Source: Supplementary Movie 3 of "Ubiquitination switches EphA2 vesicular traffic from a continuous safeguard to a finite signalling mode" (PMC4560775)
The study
The authors use live imaging of fluorescently tagged EphA2 in cultured Cos-7 cells to ask how movement of the receptor between the plasma membrane and internal membranes relates to its activity, with and without its ligand ephrinA1.

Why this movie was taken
Pervanadate inhibits protein tyrosine phosphatases and is used here to activate the receptor without ligand; companion movies use ephrinA1-Fc instead. Live Cos-7 cells express EphA2-mCitrine and mCherry-Rab5, a marker of early endosomes. Freshly prepared pervanadate (0.33 mM) was added immediately after the first frame. Three panels show the same field: left, EphA2-mCitrine in inverted grey scale (darker means more signal); middle, mCherry-Rab5 in inverted grey scale; right, overlay with EphA2 green and Rab5 magenta (overlap appears white). Confocal time lapse, one frame every 40 s, 60 frames; the printed clock (min:s) runs from 00:00 to 39:20. No scale bar is visible or stated.

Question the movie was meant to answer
How are EphA2 and Rab5 distributed in the cells over time after pervanadate is added, and do the two signals overlap?

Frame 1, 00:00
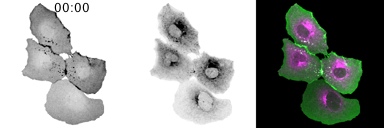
These Cos-7 cells carry EphA2, a receptor tyrosine kinase normally engaged by ephrins on neighbouring cells. Receptors that meet can phosphorylate one another, while protein tyrosine phosphatases keep removing the phosphates. Receptor taken up from the plasma membrane enters early endosomes, where the GTPase Rab5 governs fusion and sorting, and from there it can be recycled or sent for degradation. Pervanadate oxidises the phosphatases' catalytic cysteine, so the experiment asks where EphA2 goes when its own kinase activity is no longer opposed and no ligand is added.

This frame is the untreated baseline. EphA2 spreads over the whole cell surface and is enriched along the edges and cell–cell contacts of the three upper cells. Those cells also hold EphA2 vesicles, mostly on the sides facing neighbours, and several coincide with Rab5, so some receptor is already in early endosomes. Contact with endogenous ephrins might drive this, though constitutive uptake is equally possible; the lowest cell has almost no such vesicles. Most Rab5 lies in a dense cluster beside the nucleus, with fine puncta and a diffuse, probably cytosolic, pool elsewhere. That cluster contains little conspicuous EphA2, so the main Rab5 compartment and most of the receptor are still largely separate.

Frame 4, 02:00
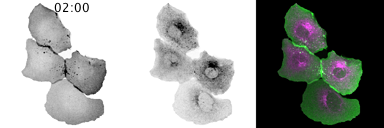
Two minutes into phosphatase inhibition, EphA2 remains mainly on the plasma membrane. There is no wave of new vesicles: those near the contacts are no more numerous, the bright group in the uppermost cell has thinned, and the lowest cell still has almost none. Some vesicles still coincide with Rab5, so earlier uptake is still passing through early endosomes, but the main perinuclear Rab5 cluster has not filled with receptor. Pervanadate may need longer to enter and act, or phosphorylated receptor may need time to be gathered and internalised.

The Rab5 clusters look weaker and the nuclei less sharply excluded, but EphA2's pale nuclear zone has faded too, so a focal shift is likely and Rab5 release cannot be inferred.

The uppermost and right-hand cells have separated: their bridging processes thinned to one strand, then parted. Early loss of adhesion or contraction is possible, but ordinary edge movement could do this, and the other EphA2-rich contacts persist.

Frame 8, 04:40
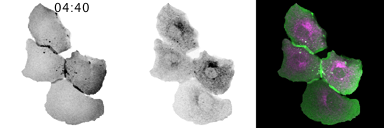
Nearly five minutes into phosphatase inhibition, EphA2 still has not been internalised in bulk. The receptor holds its plasma membrane pool and its enrichment at the surviving contacts, and the lowest cell still forms no conspicuous EphA2 vesicles. In the uppermost cell, the scattered vesicles near the contact have dwindled to two bright, Rab5-positive ones that barely move. Small endosomes may have fused into these, or the others may have recycled or left focus. Vesicles beside the contact between the left and right cells persist, so pre-existing receptor still occupies early endosomes without visibly spreading into the perinuclear Rab5 cluster.

Rab5 contrast keeps falling, most clearly in the lowest cell, whose cluster and nuclear outline are fading, while the right-hand cell keeps a dense cluster. This unevenness leaves room for a real change in Rab5 endosomes, but cells of different height would also respond differently to a focal shift.

The separated cells have not re-joined; the uppermost cell's freed edge has smoothed and retains EphA2.

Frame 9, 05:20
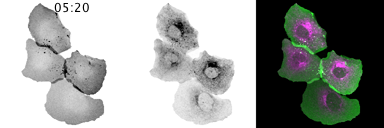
Most of the early fading of the endosomes was optical, but not all of it. In a single 40 s step the perinuclear Rab5 clusters and sharply excluded nuclei return, and EphA2's pale central zone returns with them. Endosomes would hardly reassemble in all four cells at once, so the focal plane has come back. In the uppermost and right-hand cells the Rab5 cluster regains nearly its starting contrast over the rest of the cell. In the left cell it regains about three quarters and in the lowest only about 60%, so a real loosening of Rab5 endosomes may already be under way there.

Several Rab5-positive EphA2 vesicles are again visible in the uppermost cell beside its contact with the left cell, so the earlier dwindling to two probably reflected vesicles out of focus rather than fusion or recycling. Their return cannot be counted as new uptake. EphA2 remains at the plasma membrane and contacts, the lowest cell still lacks conspicuous vesicles, and the perinuclear Rab5 clusters remain largely free of receptor, so there is no bulk response yet.

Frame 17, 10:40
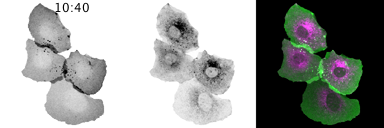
Ten minutes into phosphatase inhibition, EphA2 still shows no bulk internalisation, but the membrane at the contacts is being reorganised. The EphA2-rich contact between the uppermost and left cells broadens gradually from a compact line into a wider, uneven band, and the lowest cell's contacts broaden too. The even band between the left and lowest cells is only slightly brighter than the two cells' surface signals added together, so their margins have probably slid over one another, stacking receptor-bearing membranes without much extra receptor.

The EphA2 vesicles flanking the contacts are somewhat clearer than at 05:20, and several coincide with Rab5, but they are no more numerous than before treatment. New uptake is therefore not shown. With ephrinA1-Fc, in the companion movie, EphA2 puncta had roughly tripled by this time. The lowest cell still forms almost no vesicles. Its perinuclear Rab5 cluster keeps growing more diffuse, though its nucleus stays sharply outlined, while the uppermost and right-hand cells keep dense clusters. Those clusters still gain little EphA2.

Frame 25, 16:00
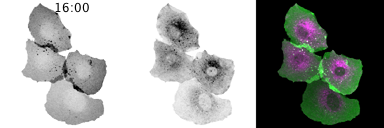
EphA2 is still mostly on the plasma membrane at 16 minutes, with no net gain of vesicles. Those in the left cell under its contact with the uppermost cell are easier to see than at 05:20, and the right-hand cell keeps its scattered group, some coinciding with Rab5 puncta. Vesicles beside the contacts are nevertheless about as many as before treatment, and a given one is no more likely to carry Rab5 in the left or right-hand cell. The early endosomes there are probably holding a steady traffic of receptor. In Cos-7 cells given the same dose, the related receptor EGFR was phosphorylated within 5 minutes, yet its overlap with Rab5 changed only marginally by 15 minutes (PMC4716840), so EphA2 may likewise be activated without being gathered into early endosomes.

The contact between the right-hand and lowest cells becomes thicker and richer in EphA2, through receptor accumulation or overlapping membranes.

The perinuclear Rab5 clusters slowly thin, most in the lowest and left cells, while some peripheral puncta stay distinct. The right-hand nucleus remains sharply outlined and total Rab5 signal in the field does not fall, so redistribution of Rab5 endosomes is more likely than defocus alone.

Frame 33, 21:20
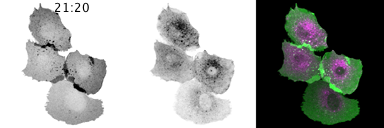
The free margins have begun to withdraw. From about 18:40 the far tip of the uppermost cell pulls back steadily, leaving two straight EphA2-bearing spikes that look like retraction fibres, and the left cell's lower outer corner recedes too. The lowest cell's smooth margin turns finely serrated from about 19 minutes because the edge falls back between teeth that stay where it had been, which fits retraction from adhesions that still hold rather than new protrusions. The right-hand cell's free margin has not moved. Rising phosphotyrosine signalling may weaken adhesions or raise contractility; neither is labelled.

In the uppermost cell, fine EphA2 puncta become more numerous away from the contact, roughly half of them on Rab5 puncta, while its dense perinuclear Rab5 cluster loosens. This is the first rise above the untreated level, and it could be modest uptake or small folds of the retreating surface. Vesicles beside the left–right contact persist, but the lowest cell still has few.

On the right-hand cell's free side, a curved EphA2-rich patch without matching Rab5 thickens, probably folded membrane such as a dorsal ruffle. The even patches beside the lowest cell still match overlapping margins, whereas the right–lowest contact is far brighter, so receptor accumulation or repeated folding is more likely there.

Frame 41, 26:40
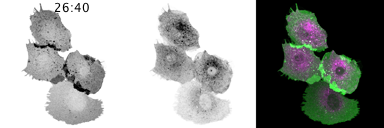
Contraction now reaches the right-hand cell, after the tip of the uppermost cell and the lower corner of the left cell had already been receding for about five minutes. Its free margin holds nearly steady until about 23:20, then its outer corner rounds off and loses about a third of its area between 24:40 and 26:40, leaving thin strands outside the body that look like retraction fibres. The uppermost cell's tip meanwhile slows to a halt by about 24:00. The left cell's spikes grow clearer as its margin falls back between them. EphA2 stimulated by ephrinA1 can drive RhoA–myosin rounding in other cells (PMC5739775), but pervanadate acts broadly and also directly activates Src-family kinases (PMC7619190), so EphA2 need not be the cause.

The EphA2-rich patch spreads along this retracting margin, which favours membrane folded back at the edge over the dorsal ruffle I suggested. The right–lowest contact also becomes lumpier and reaches further into the right-hand cell, as folding or overlap would produce.

Fine EphA2 puncta remain most numerous in the uppermost cell, with smaller gains in the left and right-hand cells, some Rab5-positive, which may be modest uptake. The plasma membrane still holds most receptor, and the perinuclear Rab5 clusters remain poor in EphA2.

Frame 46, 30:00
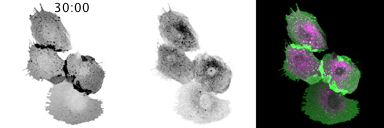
The cells' retraction now quickens and reaches new margins. The uppermost cell, whose far tip had already drawn back, pulls in along its free flank from about 28:40, leaving a pale rim, probably thinned lamella or an edge lifting out of focus. The left cell's upper outer corner rounds off progressively from about 27:20, with its largest step between 29:20 and 30:00, and leaves beaded strands like retraction fibres, while the right-hand cell's pointed tip fades into a faint remnant. Actomyosin pulling on weakened substrate adhesions would explain this, though neither is labelled. The lowest cell remains spread and serrated.

Contacts between cells hold as free margins give way, and the EphA2-rich left–right contact becomes more continuous. Total EphA2 signal in the field has not changed, so tension or folding probably packs existing surface receptor more tightly.

The uppermost cell's Rab5 cluster elongates along the retracting side, so its endosomes are probably crowded by the shape change. EphA2 puncta persist in the upper three cells, some Rab5-positive, but the perinuclear clusters still gain little receptor.

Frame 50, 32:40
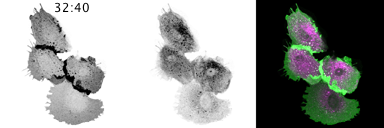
The contracting cells are now gathering their surface membrane at the edges. By 31:20, EphA2-rich lumps form and then merge along the uppermost cell's free side, at the border of its dense body, while the pale rim outside fades. They lack matching Rab5, so they are probably folds or small blebs of plasma membrane left in excess as the cell shrinks, not endosomes. The right-hand cell showed the same pattern earlier, and its margin now bulges into rounded EphA2-rich lobes.

The sheet-like overlap between the left and lowest cells is also changing: one border thickens step by step into an intense EphA2 band, like the right–lowest contact. An overlapping margin may be crumpling back, or receptor may be collecting there; brightness cannot separate these. The upper–left contact also becomes more continuous.

EphA2 puncta do not become more numerous overall, and the fine ones in the uppermost cell thin out, but in the left and right-hand cells a larger share now carries Rab5 than at the start. Existing vesicles may be acquiring Rab5, or Rab5 puncta may simply be easier to see as the cells compact. Most receptor still sits at the surface, the perinuclear Rab5 clusters remain poor in it, and the lowest cell stays spread.

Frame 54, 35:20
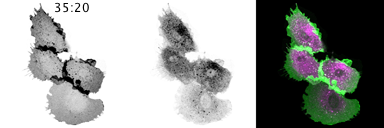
The lowest cell now takes the opposite course to its neighbours: it spreads again. From about 32:40 its tapered end fills out and becomes smooth, and the notches along its opposite margin begin to fill, so its earlier retraction was partly reversible. Rab5 puncta around its nucleus become larger and more numerous, and most of its few EphA2 puncta now coincide with Rab5. Renewed actin-driven protrusion and endosome fusion would explain these changes; neither is measured.

The three upper cells are still crumpling their surface membrane. Along the uppermost cell's free side the EphA2-rich lumps grow into overlapping flaps and small lobes, and its opposite margin becomes scalloped between spikes, as ruffles or blebs raised by continuing contraction would.

The contacts hold but lose their uniformity. From about 34:00, paler gaps appear in the left–lowest band and then at the lower end of the left–right contact, as expected if a sheet is folding or two margins are separating locally. Beside the right–lowest contact, an EphA2 ring closes into a solid lump without an obvious Rab5 match, probably a collapsing membrane fold.

EphA2 vesicles near the upper contact become fewer or dimmer, while those in the right-hand cell persist, and the perinuclear Rab5 clusters remain poor in receptor.

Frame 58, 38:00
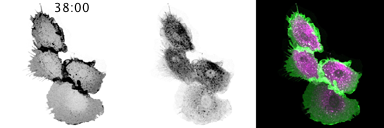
The three upper cells keep contracting, and their organelle-rich bodies are pulling in faster than their outermost membrane. The left cell shows this best: its Rab5-filled body narrows toward its contacts, while its lamella, which holds EphA2 but little Rab5, stays pinned at the tips of its spikes and falls back between them. Actomyosin is probably drawing the thick cytoplasm inward while remaining adhesions hold the thin edge. Crowding can also explain the denser Rab5 in the upper cells without new recruitment to endosomes.

Surplus membrane keeps folding. Flaps along the uppermost cell's free side join into a scalloped rim, and its lower tip rounds into an EphA2-rich lobe. From 36:40 an EphA2-lined loop opens at the upper end of the left–right contact, so the margins there are probably peeling apart or ruffling, although the contact holds below.

The lowest cell keeps the ground it regained, with most of its serrations filled in, and EphA2-rich beads now line its free margin. They resemble the edge folds of its neighbours or ruffles of a re-spreading edge, and match no obvious Rab5. Its Rab5 puncta stay numerous. Rab5-positive EphA2 vesicles persist near contacts in the upper cells, but most receptor remains at the surface.

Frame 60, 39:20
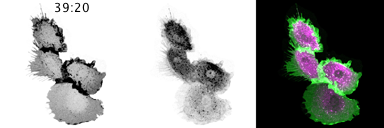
Contraction now takes in the uppermost cell's far end. Its Rab5-filled body draws down toward the contact below, fastest after 38:40, leaving fine EphA2-bearing spikes where its edge had been, probably retraction fibres. Its Rab5 is packed more densely, as crowding would produce. The left cell's body keeps narrowing behind a spiky lamella that is itself falling back, and the right-hand cell's free margin breaks into more EphA2-rich lobes. The lowest cell stays spread, and the EphA2-rich beads along its free margin brighten.

The loop at the upper end of the left–right contact narrows again, which favours a ruffling fold over the margins peeling apart that I suggested. The lumps along the right–lowest contact merge into a more compact band, so the contacts still hold.

Over 39 minutes, then, EphA2 overlaps Rab5 only in scattered vesicles, fewest in the lowest cell, and most receptor stays at the surface. With ephrinA1-Fc, in the companion movie, puncta multiplied three- to fourfold within 27 minutes while the surface pool emptied. If pervanadate did activate EphA2, which is not measured here, activation alone did not drive bulk uptake into early endosomes. EGFR in pervanadate-treated Cos-7 cells likewise kept recycling without being degraded (PMC4716840), so rapid recycling could hide some traffic.

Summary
EphA2 is a receptor tyrosine kinase whose phosphorylation is opposed by phosphatases. Pervanadate blocks these broadly, while Rab5 marks early endosomes receiving internalised receptor. At 00:00, EphA2 covers the plasma membrane and is enriched at contacts, with some Rab5-positive vesicles in the upper three cells; most Rab5 is perinuclear. Much of the Rab5 fading before 05:20 was defocus, but the lowest and left cells' clusters recover only partly and go on dispersing; the upper and right-hand clusters loosen later, by about 22:00. Through 16:00 EphA2 vesicles are no more numerous than before treatment, while contacts broaden, partly by overlap of margins. Fine EphA2 puncta then increase modestly, mainly in the uppermost cell, until about 30:00 and decline again. Retraction starts at about 18:40 with the uppermost cell's far tip, the left cell's lower corner and the lowest cell's serrated edge, reaches the right-hand cell at about 24:00, and quickens in the upper and left cells from 27:20–28:40. Actomyosin probably drives this; surface membrane gathers into EphA2-rich folds and lobes, and retraction fibres remain. From about 32:40 the lowest cell partly re-spreads and gains Rab5 puncta. By 39:20 the upper three bodies are compact, but their contacts hold.

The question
EphA2 stays mainly at the plasma membrane throughout, increasingly concentrated at contacts and folded margins. Its total signal changes by only about 5%, so packing of existing membrane explains much of the brightening. Rab5 starts perinuclear (00:00), becomes more scattered by 21:20 and is crowded into the contracted bodies by 39:20. The signals overlap in scattered vesicles, some present before treatment. In the left, right-hand and lowest cells the share of EphA2 vesicles carrying Rab5 is higher after about 30:00 than early on, though the vesicles stay few. There is no bulk transfer into early endosomes: in the companion movie ephrinA1-Fc multiplies EphA2 puncta three- to fourfold within 27 minutes and empties the surface. This resembles EGFR in Cos-7 cells at the same dose, whose overlap with Rab5 changed only marginally after 15 minutes (PMC4716840). Pale overlap along late rims probably reflects folded membrane over crowded cytoplasm. Without a vehicle control, phosphorylation readout or recycling measurement, the small late changes cannot be attributed to EphA2 activation.

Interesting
First, the lowest cell has the weakest EphA2 signal, few EphA2 vesicles and only a shallow, partly reversible retraction; its margin fills in again from about 32:40 while its neighbours collapse. Receptor level may set sensitivity to phosphatase inhibition. Confidence is high for the re-spreading, low for the cause, with one such cell. Compare many cells across expression levels, including kinase-dead EphA2 and untransfected cells given pervanadate, and inhibit Src, which pervanadate also activates directly (PMC7619190).

Second, free margins retract while EphA2-rich contacts hold, although one thin bridge parted by 02:00. Contacts may resist tension better than substrate adhesions, or trap EphA2 through endogenous ephrins. The pattern is clear, the cause uncertain. Image cadherin and paxillin, inhibit ROCK or myosin, and measure contact EphA2 against a neutral membrane marker to separate folding from receptor accumulation.

Third, the lowest cell's perinuclear Rab5 cluster disperses within about 15 minutes, before any retraction, and distinct Rab5 puncta multiply after about 34:00. Phosphatase inhibition may alter endosome transport or Rab5 recruitment. Confidence is good for dispersal, since its nucleus stays sharply outlined, and low for cause. Take z-stacks with vehicle controls, and label microtubules and a second endosome marker such as EEA1.

